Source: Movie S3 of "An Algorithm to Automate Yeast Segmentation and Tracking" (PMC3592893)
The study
The authors present a program that outlines (segments) and tracks individual budding yeast (Saccharomyces cerevisiae) in phase-contrast time-lapse images. It sums watershed segmentations made at every possible intensity threshold. Cells are chosen semi-manually in the last frame, then followed backwards in time.

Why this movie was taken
It appears to be one of three fields of view used to test the program on cycling cells; the caption only says "see main text". Cells grew in a microfluidic flow cell at 30°C in synthetic complete medium with 2% glucose, without mating pheromone as far as we can tell. Strains in the paper are W303-congenic and carry WHI5-GFP and HTB2-mCherry; which strain is shown is not stated, and no fluorescence panel is labelled here. Right panel: phase image only, in false colour. Left panel: the same phase image with the segmentation overlaid as coloured outlines; the meaning of individual outline colours is not stated. Images every 3 min, printed clock 0 to 300 min, shown in forward time. 63X objective; no scale bar seen.

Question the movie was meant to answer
How well do the program's outlines match each yeast cell's boundary, and keep to the same cell, over the recording?

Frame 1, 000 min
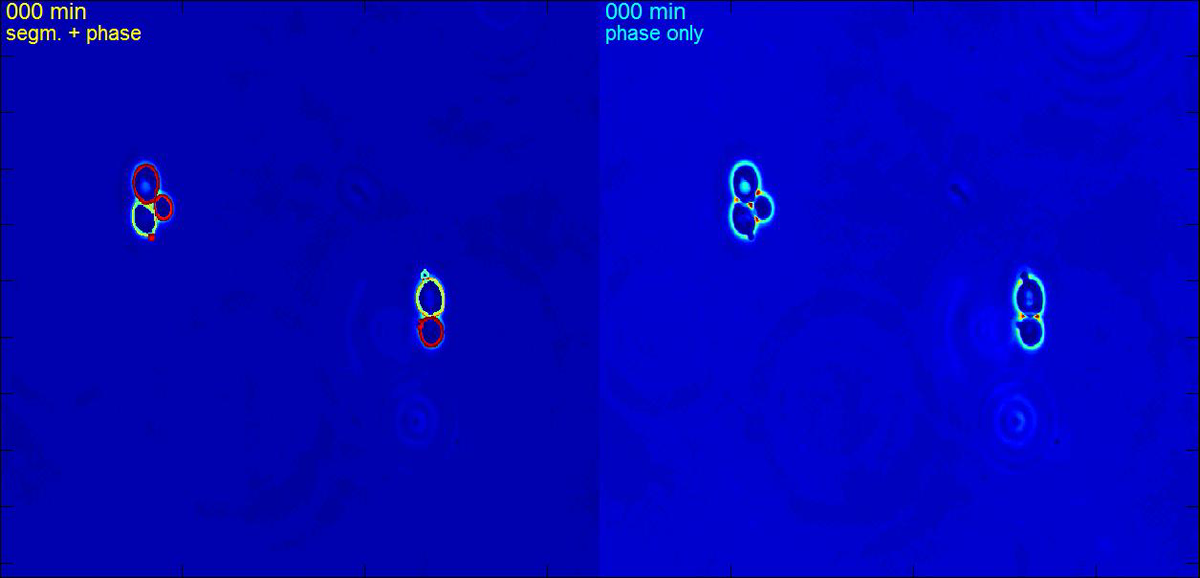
These are budding yeast, which multiply by growing a new cell from the surface of an old one. From other work, G1 cells pass Start as Cln3-Cdk1 activity and the inactivation of Whi5 release the SBF transcription factor; whether growth acts by diluting Whi5 or by raising Cln3 is disputed (PMC8592568). Cdc42 then marks one cortical site, and actin cables direct secretion there, so nearly all growth goes into the bud. After mitosis, septum formation and wall digestion separate the two cells. The daughter is usually born smaller and spends longer in G1. In glucose at 30°C a cycle takes roughly 90 minutes, so 300 minutes should allow about three rounds. The test is whether the outlines hold on to each cell as buds appear and neighbours crowd in.

The field starts with two small clusters, a trio and a pair, whose cells touch but are each bounded by their own phase halo. The smaller cell in the trio could be a recent daughter or a large bud; phase contrast cannot show whether cytokinesis is complete. Tiny separate outlines sit at the free pole of the trio's lower cell, at the free pole of the pair's upper cell and on the flank of the pair's lower cell, where a dark nub also interrupts the phase halo. These are probably newly emerged buds, which would place all three mothers just past Start. Because tracking runs backwards, such specks may be buds recognised from their later, larger forms; growth there would confirm it.

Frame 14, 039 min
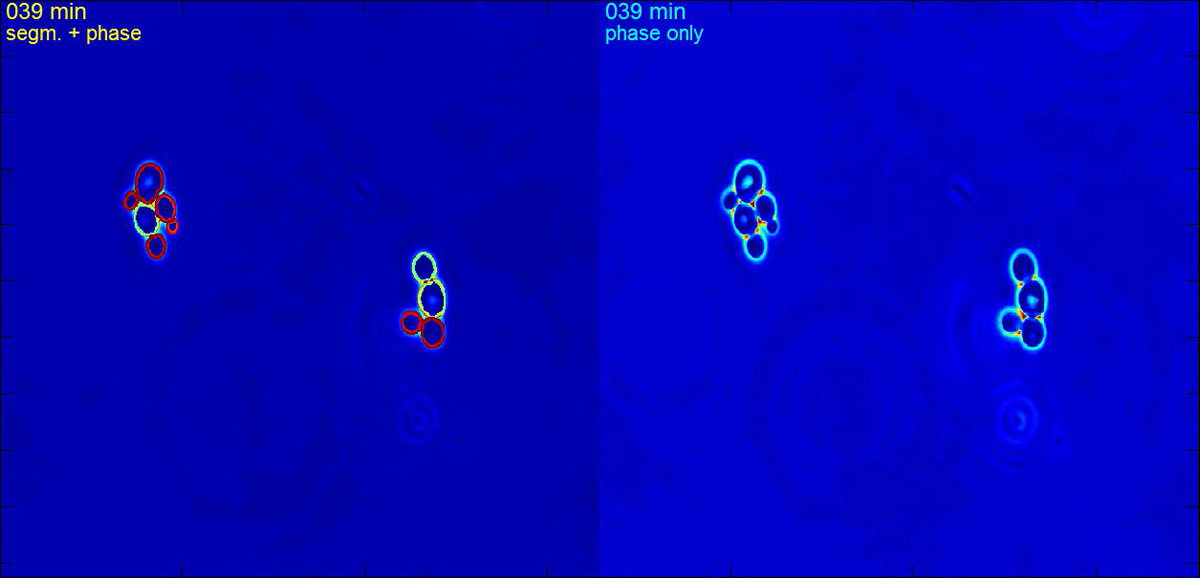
All five original cells have now passed Start and are building buds. The specks on the trio's lower cell and on both cells of the pair swell steadily, confirming that they were young buds. The trio's other two cells follow: the smallest has a nub by about 15 minutes and the largest by about 24. The bud beside the largest, upper cell most likely belongs to it, since the lower cell is already budded.

The trio's smallest cell budding itself argues that it was a separate daughter, not an attached bud. It starts later than the first three, as a longer daughter G1 predicts, but about 9 minutes before the trio's largest cell, so size alone doesn't set the order.

The mothers enlarge by only a few per cent while the buds grow, as expected if actin-guided secretion is feeding the buds. The pair's upper bud already has nearly 60% of its mother's outlined area and the lower bud about half, though phase cannot show whether mitosis has begun. The outlines keep all ten bodies separate.

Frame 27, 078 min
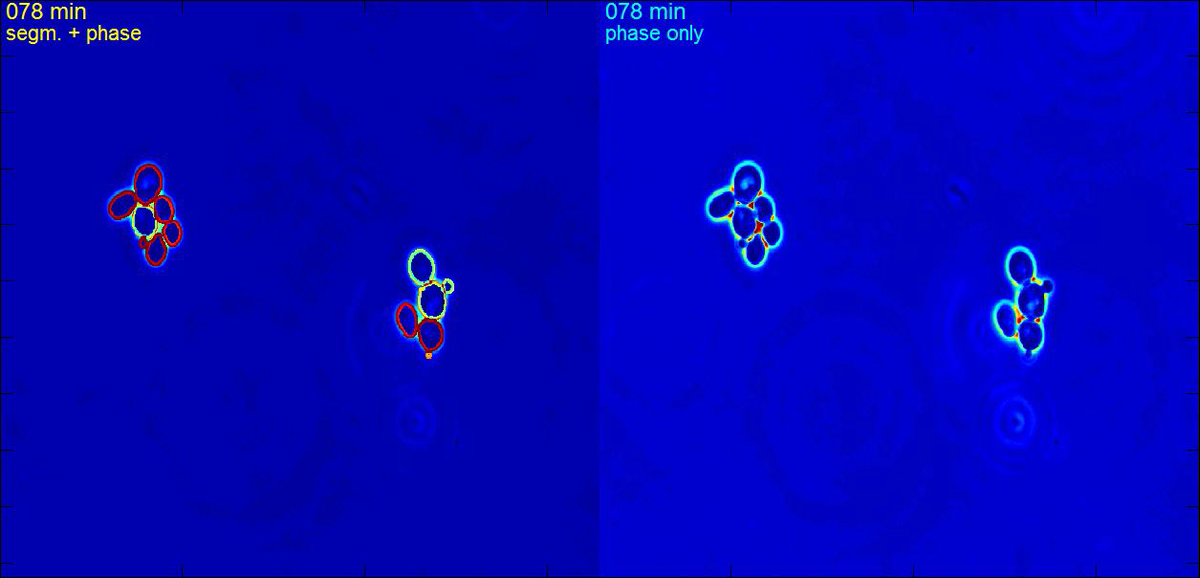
The three cells that budded first have apparently completed a cycle and entered the next. The clearest sign of separation is in the pair: between 60 and 66 minutes the lower cell's bud turns until its long axis lies along its mother's flank, probably because septum digestion has loosened the neck. The pair's upper cell has a nub beside its first bud by 66 minutes, which grows into a small round bud. The pair's lower cell has a nub at its free pole by 75-78 minutes. Another small bud, outlined from 66, sits where the trio's lower cell meets its first bud and most likely belongs to that mother.

Because a cell normally makes one bud per cycle, rebudding implies that mitotic exit lowered Cdk activity and let these mothers pass Start again. Mother cycles here are roughly 66-78 minutes, shorter than my 90-minute estimate. Their first daughters, now about 60-75% of their mothers' outlined area, remain unbudded, consistent with a longer daughter G1; Ace2's repression of *CLN3* in daughters may contribute (PMC2756959).

The trio's two later starters are still enlarging their first buds, keeping their lag. Outlines now separate thirteen bodies, including the new buds.

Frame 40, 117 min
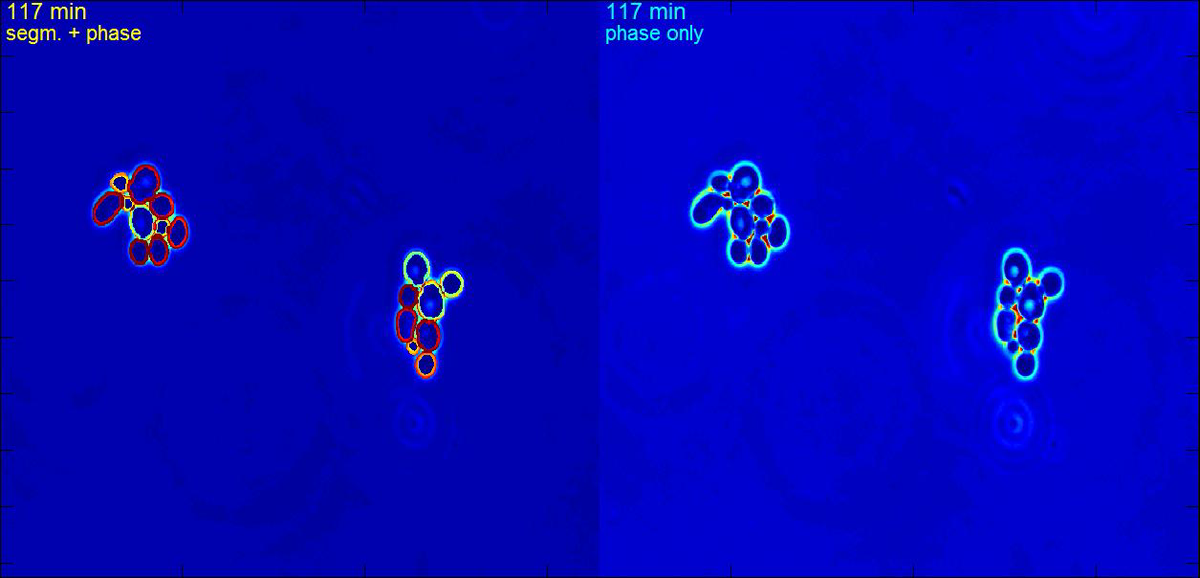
The first daughters in the pair's lineage have now apparently passed their own Start. A bud appears beside the upper daughter's neck at 81 minutes, and another at the far end of the lower cell's daughter at about 93. Both mothers were already carrying second buds, so these most likely belong to the daughters. Each comes about 15 minutes after its mother rebudded, a modest delay that fits daughters born large enough to need little G1 growth; Whi5 itself is not shown here.

The trio's late starters seem to be following. A bud beside the upper cell, first plain at 99-102 minutes, gives it a cycle of about 75 minutes if it is the parent. Two other small buds lie in crowded junctions, one from about 90 minutes and one from 108-111, where parentage is uncertain. The elongated daughter swings outward between about 102 and 111 minutes, probably freed by septum digestion and pushed by the growing buds.

Meanwhile the earlier second buds enlarge greatly while their mothers change little, as expected for bud-directed secretion. Outlines now separate eighteen bodies, five more than before, and still follow the boundaries in contact zones.

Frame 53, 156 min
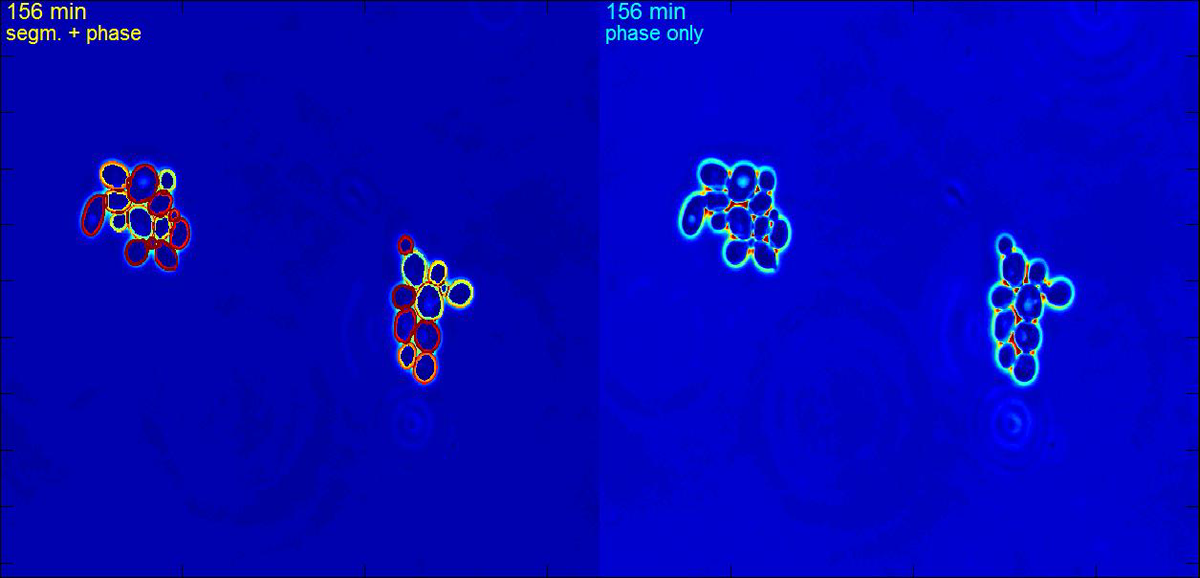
A third wave of budding is under way, and the generations are drifting out of phase because each cell reaches Start on its own schedule. By 138 minutes the pair's upper daughter has a nub at its free pole, and from 135 another small bud emerges in the junction between that daughter, its mother and the outer cell. If the mother made the junction bud, her cycle is again about 70 minutes. The daughter's interval would then be only about 57, so my parentage for the 66- and 81-minute buds is less certain than I implied. By 150-153 a further small body is outlined between the mother and the outer cell; the outer cell, born from the 66-minute bud, could be its parent.

In the trio's cluster, a bud emerges at 123 minutes between the upper cell and its neighbour. The upper cell's earlier bud is still swelling, so the neighbour, probably a daughter, is the likelier parent. Three more follow: one from about 129-135 between the lower cell and the elongated daughter's side, possibly the lower cell's third, and two from about 144, between the two lowest cells and on the outer flank.

The older buds have rounded to near full size, pushing their neighbours outward. Outlines now number about twenty-five and pick up the new buds early, though parentage there stays ambiguous.

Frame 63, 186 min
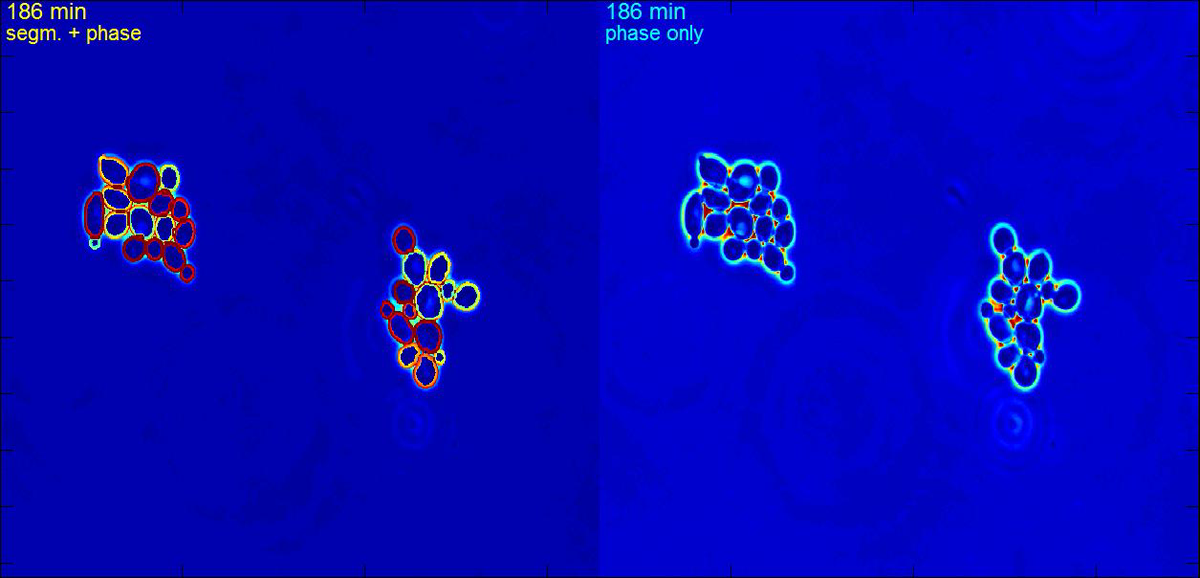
The cells keep entering new cycles at staggered times, so one colony now holds newborn buds beside nearly mature ones. In the trio's cluster, a bud emerges from the outermost lower cell by about 162 minutes and grows steadily. The elongated daughter puts out its own bud at a free pole by about 177. The bud that arose beside that daughter near 130 minutes, now much larger, therefore more likely belongs to a neighbour, since a roughly 45-minute cycle would be implausible.

In the pair's cluster, a small body is outlined in the central junction from about 159, and buds appear near the lower end and on the outer flank by 171. The elongated cell carrying the flank bud begins to tilt as they grow. The terminal bud first seen at 138 has become a large ovoid, as sustained secretion into the bud would produce.

One upper cell in the trio's cluster becomes pointed from about 180, possibly an emerging bud, but at 186 it still shares one outline. Outlines now mark about thirty bodies. The central-junction body in the pair's cluster is least certain, because overlapping halos obscure the boundary; later growth would confirm a bud.

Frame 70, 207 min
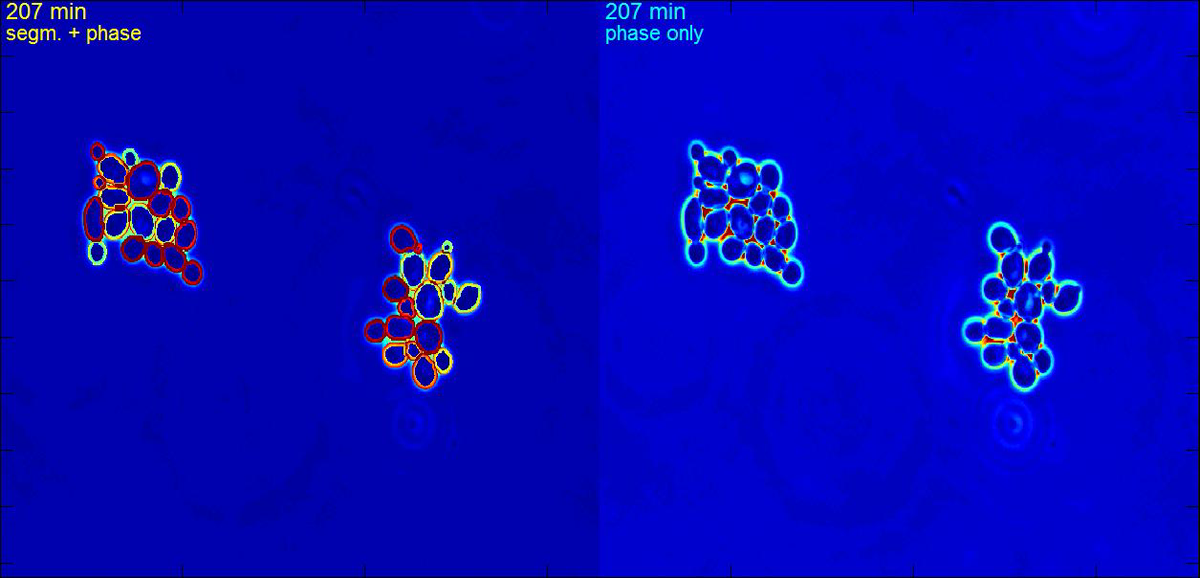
The colony keeps adding buds in both clusters as more cells apparently pass Start. In the trio's cluster, the pointed upper cell was indeed budding: its tip has its own outline by 189 minutes and rounds up by 207. A bud appears between that cell and its large neighbour around 195, and a smaller one on the outer flank by about 198. Because the pointed cell is already budded, its neighbours are the likelier parents.

In the pair's cluster, a nub emerges at an outer cell's free pole by 198. If that cell was the 135-minute junction bud, it has taken about 63 minutes from emerging to budding itself. A small body is outlined among the lower cells from about 195-198, and a speck sits beside the top cell's neck by 204. The doubtful body in the central junction has enlarged, supporting a true bud. The outer-flank bud swells rapidly, swinging outward as the cell beside it rotates, probably pushed by growth in the junction.

W303 strains commonly carry a *bud4* mutation that weakens axial budding, so bud position alone can't settle parentage. The outlines now separate about thirty-six bodies.

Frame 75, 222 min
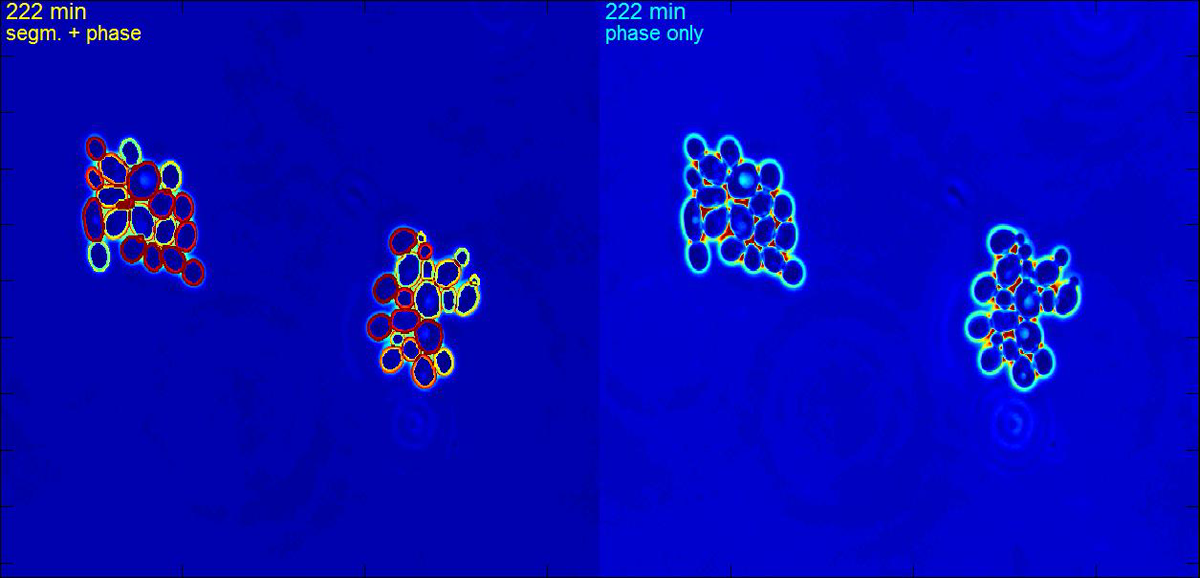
New buds now come mainly from the pair's cluster, where several more cells have apparently passed Start, while the trio's cluster mostly enlarges the buds it already has. In the pair's cluster, a narrow body is outlined between the upper daughter and its outer neighbour from 210 minutes. If the original upper cell made it, her buds at 66, 135 and 210 keep a 70-75 minute rhythm. A bud appears in the lower junction by 213, and by 219 a nub caps the rounded outer cell that began as her 66-minute bud. If the body first outlined beside that outer cell near 150 was its first bud, its second cycle also took about 70 minutes.

The earlier speck beside the top cell has grown, yet a second tiny bud appears there by 222. One cell should not carry two such young buds, so probably only one is the top cell's own. The newer one fits the top cell, which itself appeared at 138, and the older one fits the daughter below it.

Outlines now number about forty-one. A flattened outline in the trio's central junction, present since about 207, still encloses mostly bright halo and may not be a bud; sustained growth would distinguish them.

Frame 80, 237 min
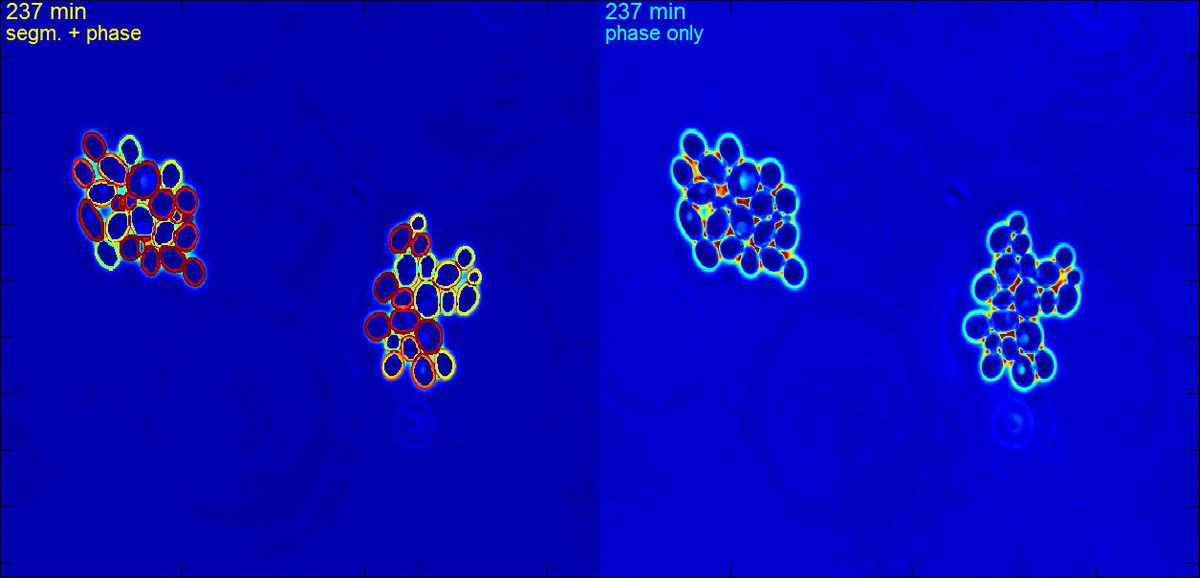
Budding now moves to the trio's cluster, while the pair's cluster gains no new outline and fills the buds it has. In the pair, the tiny bud that appeared beside the top cell at 222 minutes becomes a distinct round bud at the cluster's tip, while the older one beside it also enlarges. Both are therefore real buds, probably from different parents. The outer cell's nub and the lower-junction bud grow too, as sustained secretion into buds predicts.

In the trio's cluster, a small bud is outlined between the right-flank cells by 228 minutes and a second just outside it by 234-237, so two neighbours have apparently passed Start. A left-flank bud swells strongly and pushes outward. Between about 225 and 231 minutes, the cell hanging below the elongated flank cell swings inward against its neighbours. Its wall joint has probably loosened through septum digestion, letting contact forces pivot it, though phase cannot show separation.

The doubtful central outline has become two, and by 237 dark bodies are replacing part of the bright halo there, which favours true buds. Meanwhile the trio's original smallest cell has enlarged by about half since 198 minutes, unlike the other founders. A thin outline low in this cluster has no matching body in phase yet. Outlines now number about forty-five.

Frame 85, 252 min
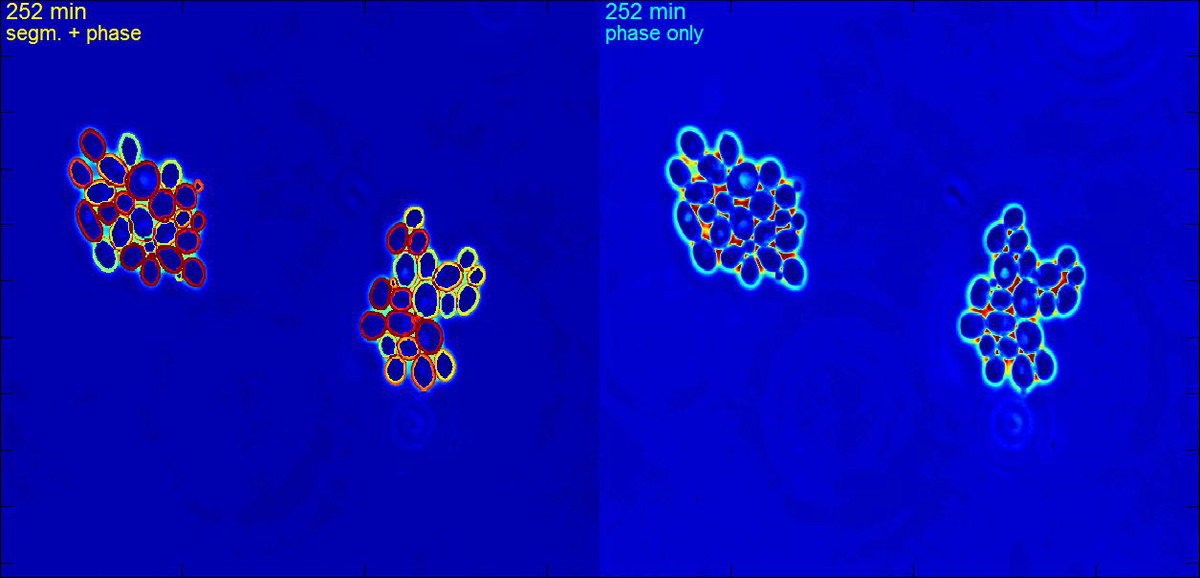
Both clusters keep adding buds, most visibly the trio's, where several cells have apparently passed Start within about ten minutes. On the right flank, the two small buds first seen between 228 and 237 minutes both enlarge, so two different neighbours are the likelier parents. A tiny bud is outlined farther up this flank by 243, and another appears between two lower-right cells by about 246. Low in the cluster, a small body becomes distinct in phase among the lower cells by about 246-252, all early in bud-directed secretion.

In the trio's central junction, two rounded bodies now fill space that was mostly bright halo. Buds that were hidden in the overlapping halos fit this best, and their growth probably helps push their neighbours apart.

In the pair's cluster, the tip bud and the outer buds keep swelling. A left-flank cell turns and shifts downward as a new small bud is outlined between it and the upper daughter from 246-249, so that bud may be helping to displace it. A speck also appears in the central junction by 252. A slight point at the lowest cell's pole by 246-252 may be a new bud, but has no clear outline yet. Outlines now number about fifty.

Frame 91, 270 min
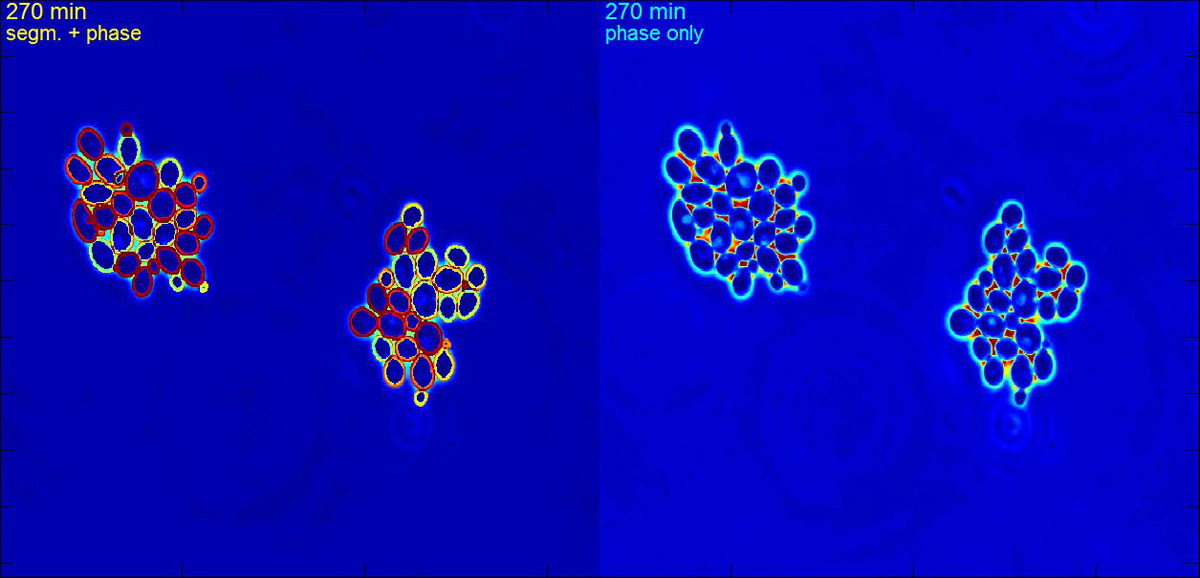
New buds keep appearing in both clusters, as more cells apparently pass Start and direct secretion to a new site. The lowest cell of the pair's cluster was indeed budding: its pole carries an outlined speck by 255 minutes and a distinct round bud by 270, while the mother changes little. The trio's elongated upper cell does the same from about 258, and a lower-right cell has a speck at its free corner by 264.

All three buds face outward. That may reflect distal-pole budding, plausible if axial budding is weakened, but buds are also easiest to detect on exposed surfaces.

In the pair's cluster, a small left-flank bud and the central-junction bud enlarge, and the neighbouring leftmost cell moves outward, probably pushed. Specks also appear on the lower-right flank by 264 and among the right-flank cells by about 270.

The outlines, now nearly sixty, catch exposed buds early. Two new small outlines in the trio's cluster are less certain. One lies in its upper interior at 270 and needs later growth to confirm it. The other is a ring at the contact between the elongated flank cell and its neighbour; it lies over the flank cell's pale vacuole, so it may not be a cell at all.

